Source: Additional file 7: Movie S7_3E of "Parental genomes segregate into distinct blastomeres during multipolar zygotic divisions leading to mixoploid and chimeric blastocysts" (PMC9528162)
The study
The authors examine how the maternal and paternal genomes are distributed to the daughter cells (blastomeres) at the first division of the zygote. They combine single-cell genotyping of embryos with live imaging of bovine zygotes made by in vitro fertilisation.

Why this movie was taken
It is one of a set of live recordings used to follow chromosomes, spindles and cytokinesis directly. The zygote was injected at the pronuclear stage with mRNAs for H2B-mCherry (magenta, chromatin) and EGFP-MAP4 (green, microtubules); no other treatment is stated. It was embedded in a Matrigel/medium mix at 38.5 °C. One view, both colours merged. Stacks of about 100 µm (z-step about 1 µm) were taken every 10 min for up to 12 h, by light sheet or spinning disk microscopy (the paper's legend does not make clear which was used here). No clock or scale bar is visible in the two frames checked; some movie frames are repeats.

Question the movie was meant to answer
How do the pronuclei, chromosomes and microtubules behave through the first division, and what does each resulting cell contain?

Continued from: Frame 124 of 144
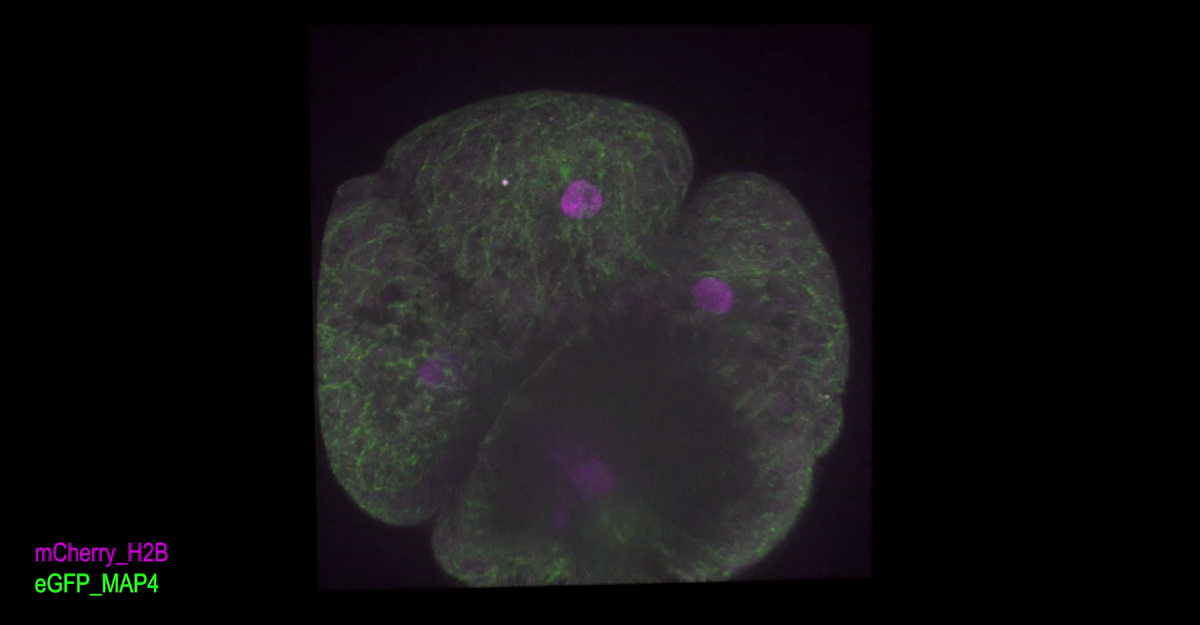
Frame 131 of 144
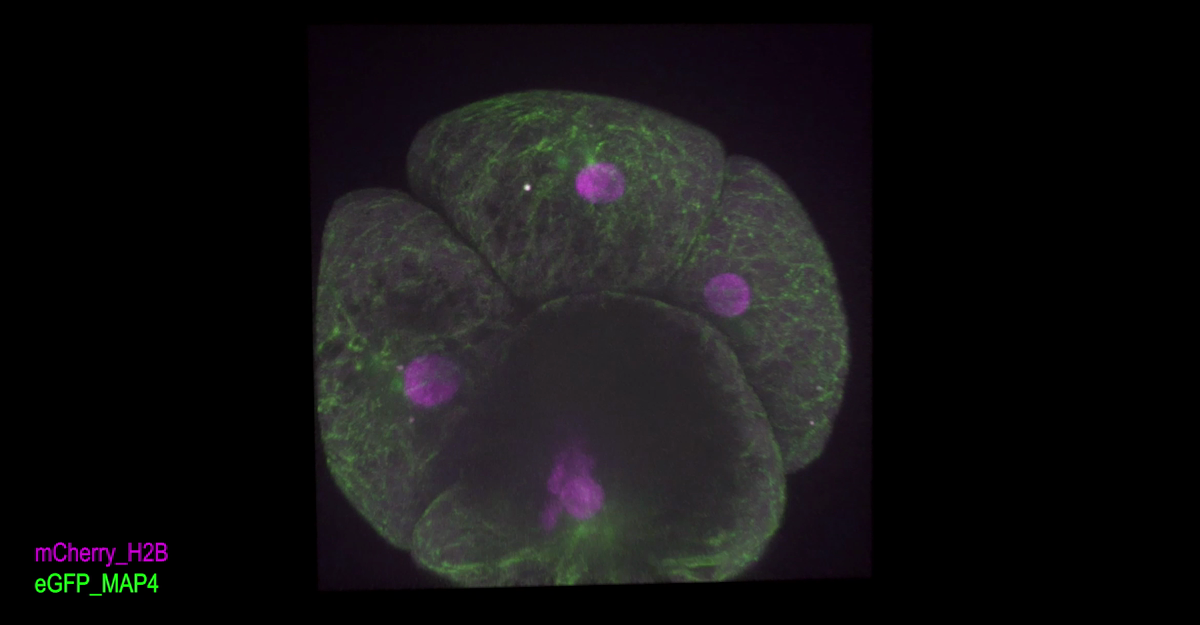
The zygote has cleaved directly into four blastomere-sized cells, each with visible chromatin, so both spindles have contributed to partitioning one cytoplasm. The furrows first become continuous boundaries around the upper and lower cells, then neighbouring surfaces press closer together. The border between the two cortical-spindle daughters is only partly traceable, so full abscission there remains unproven.

The two far-spindle nuclei stay round, and a bright MAP4 focus with radiating fibres persists beside one, probably its centrosome. One cortical-spindle product, which I called patchy, is now a large round nucleus, though part of that change is focus; faint specks nearby may be micronuclei or debris. Its counterpart remains a cluster of lobes beside another MAP4 focus, as expected if scattered chromosomes acquired envelopes separately or fused incompletely.

Because the far pronucleus supplied its own spindle, its two daughters probably lack the genome carried by the cortical one. H2B cannot reveal parental origin, so uniparental inheritance remains an inference.

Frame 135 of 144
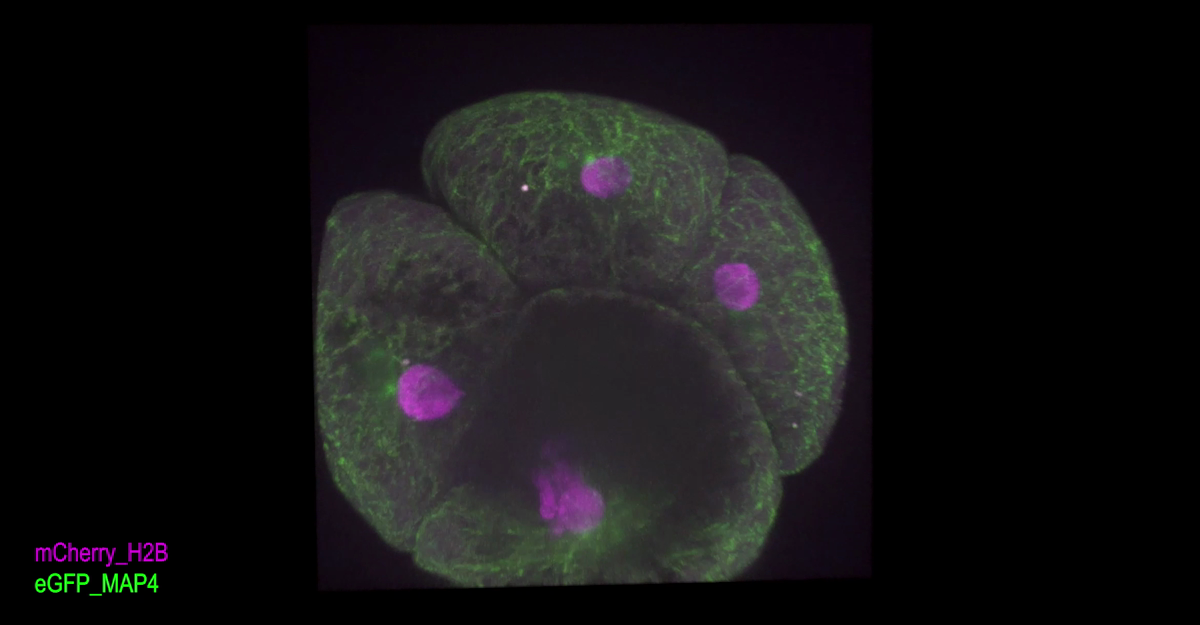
The four blastomeres have settled into interphase without further cleavage, and their nuclei are still being remodelled. The visible change comes as one step at the end, because the frames before it look like repeats. The two far-spindle nuclei stay round and the cell borders hold.

The cortical-spindle nucleus I called large and round becomes a teardrop, with H2B drawn into a point facing the embryo's interior, opposite a compact MAP4 focus that is probably its centrosome. A remnant of the anaphase bridge could be tethering it, broadly toward its sister, while microtubules hold the other side. No thread is visible, so a fused chromosome lobe or a different focal slice is also possible.

The sister remains several closely packed, finger-like lobes, favouring a lasting product of scattered chromosomes over mere delay. The speck beside the teardrop persists, but its mixed signal in both channels makes debris at least as likely as a micronucleus.

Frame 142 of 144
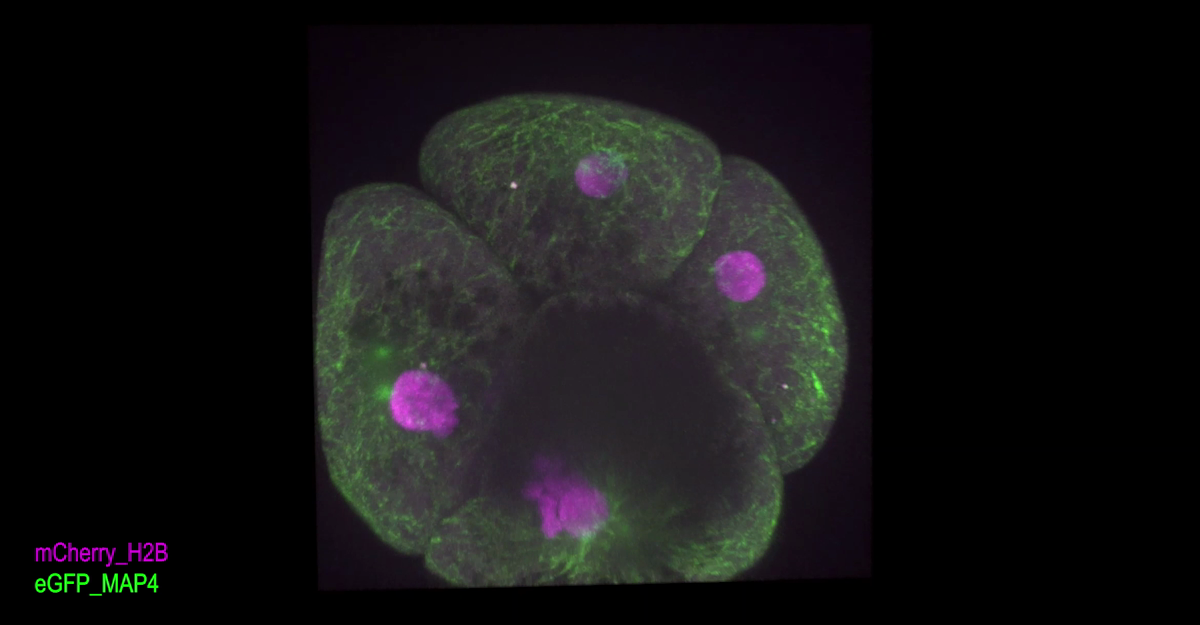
The four blastomeres remain in interphase while the abnormal nuclei keep changing shape without becoming normal. The teardrop nucleus loses its sharp point in two steps, rounding up but keeping blunt lobes on the side toward its sister. A bridge remnant may have let go or relaxed, letting the envelope recoil; equally, the point may have been one lobe of incompletely merged chromosomes, now seen in another slice. A lasting taut tether is therefore less likely.

A second MAP4 focus, earlier only a haze, is now distinct near this nucleus's first. A far-spindle daughter also shows two foci, so the pair is more probably one centrosome whose halves have separated after mitosis than an extra pole from the disordered cortical spindle.

The sister nucleus stays lobed beside a MAP4 focus that now radiates clearer fibres, so its fragmentation has outlasted early nuclear reassembly. Both far-spindle nuclei stay round, and the cortical products cover about 1.6 to 2.4 times their area in view. That is what more than one genome in the cortical spindle would predict, although focal depth and fragmentation also affect the comparison. Longer cortical microtubule bundles and the absence of chromosome condensation fit continued interphase.

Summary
The bovine zygote kept its pronuclei apart, built two spindles, and divided directly into four cells. The movie holds 40 distinct images; if each is one 10-minute stack, it spans about 6.5 hours. At frame 1, a cortical and a distant pronucleus each lay beside a pair of MAP4 foci, probably centrosomes. Dim H2B beyond the microtubule seam between the cortical foci suggests another pronucleus apposed there. The distant pronucleus apparently lost its envelope by frame 40 and the cortical one by frame 47, about 20 minutes later. The distant spindle aligned its chromosomes into a plate (frame 77), whereas the cortical spindle left many scattered. The distant spindle began anaphase at frame 95, about 2.5 hours after its chromosomes collapsed, and both were clearly in anaphase by frame 102, consistent with a shared fall in Cdk1 activity. The distant spindle separated two compact sets, while the cortical one left lagging chromosomes. Asters then spread and furrows formed between them, one-sided at frame 117 and multiple by frame 124. Four nucleated, blastomere-sized compartments were visible by frame 131. At frame 142, the distant-spindle nuclei were round and one cortical-spindle nucleus remained strongly lobed, with no new mitosis.

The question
The movie partly answers the question. It clearly shows that separate pronuclei can form separate spindles (frames 1–58), that one segregates in an orderly way and the other does not (frames 77–109), and that direct four-way cleavage follows (frames 117–131). Each cell contains chromatin: two have round nuclei from the distant spindle, and two have larger, irregular products of the cortical spindle (frame 142). One stray chromosome, probably an unseparated sister pair, can be followed into a single cortical-spindle daughter (frames 102–124). The distant pair probably lacks the cortical pronucleus's genome. Four early foci, the one-sided H2B beyond the cortical seam and the larger cortical nuclei together favour dispermy, with two genomes sharing the cortical spindle. H2B cannot identify parental origin or count chromosomes, so dispermy, uniparental content and aneuploidy remain inferences. Micronuclei and complete abscission between the cortical pair are unresolved. One embryo cannot show how common this is.

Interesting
First, both spindles entered anaphase nearly together, within about one or two imaging steps, despite scattered cortical chromosomes (frames 91–102). The distant spindle may have triggered its neighbour, as happens between two spindles in fused cultured cells. Alternatively the checkpoint may be weak, as reported in mouse embryos (PMC10965688), or satisfied by faulty attachments. I am confident of the misalignment and moderately confident of the timing, but not of the mechanism. Live MAD1 and cyclin B1 reporters, with MPS1 inhibition or delayed alignment in the distant spindle, would test it.

Second, the two pronuclei apparently broke down at different times in one cytoplasm (frames 40–47). Such asynchrony has been seen in other bovine zygotes with two spindles (PMC8563290). Local centrosome activity or unequal pronuclear maturity could set the timing. The asynchrony is fairly secure, though inferred from H2B shape. A nuclear-import reporter, Cdk1 sensor and centrosome ablation would help.

Third, a furrow divided territories belonging to different spindles (frame 124). Neighbouring asters may direct cleavage without chromosomes between them, as in Rappaport furrows, which could assign whole genomes to different cells. I am moderately confident. Active-RhoA imaging and aster ablation would test the mechanism; genotyping all four cells would test its genetic outcome.

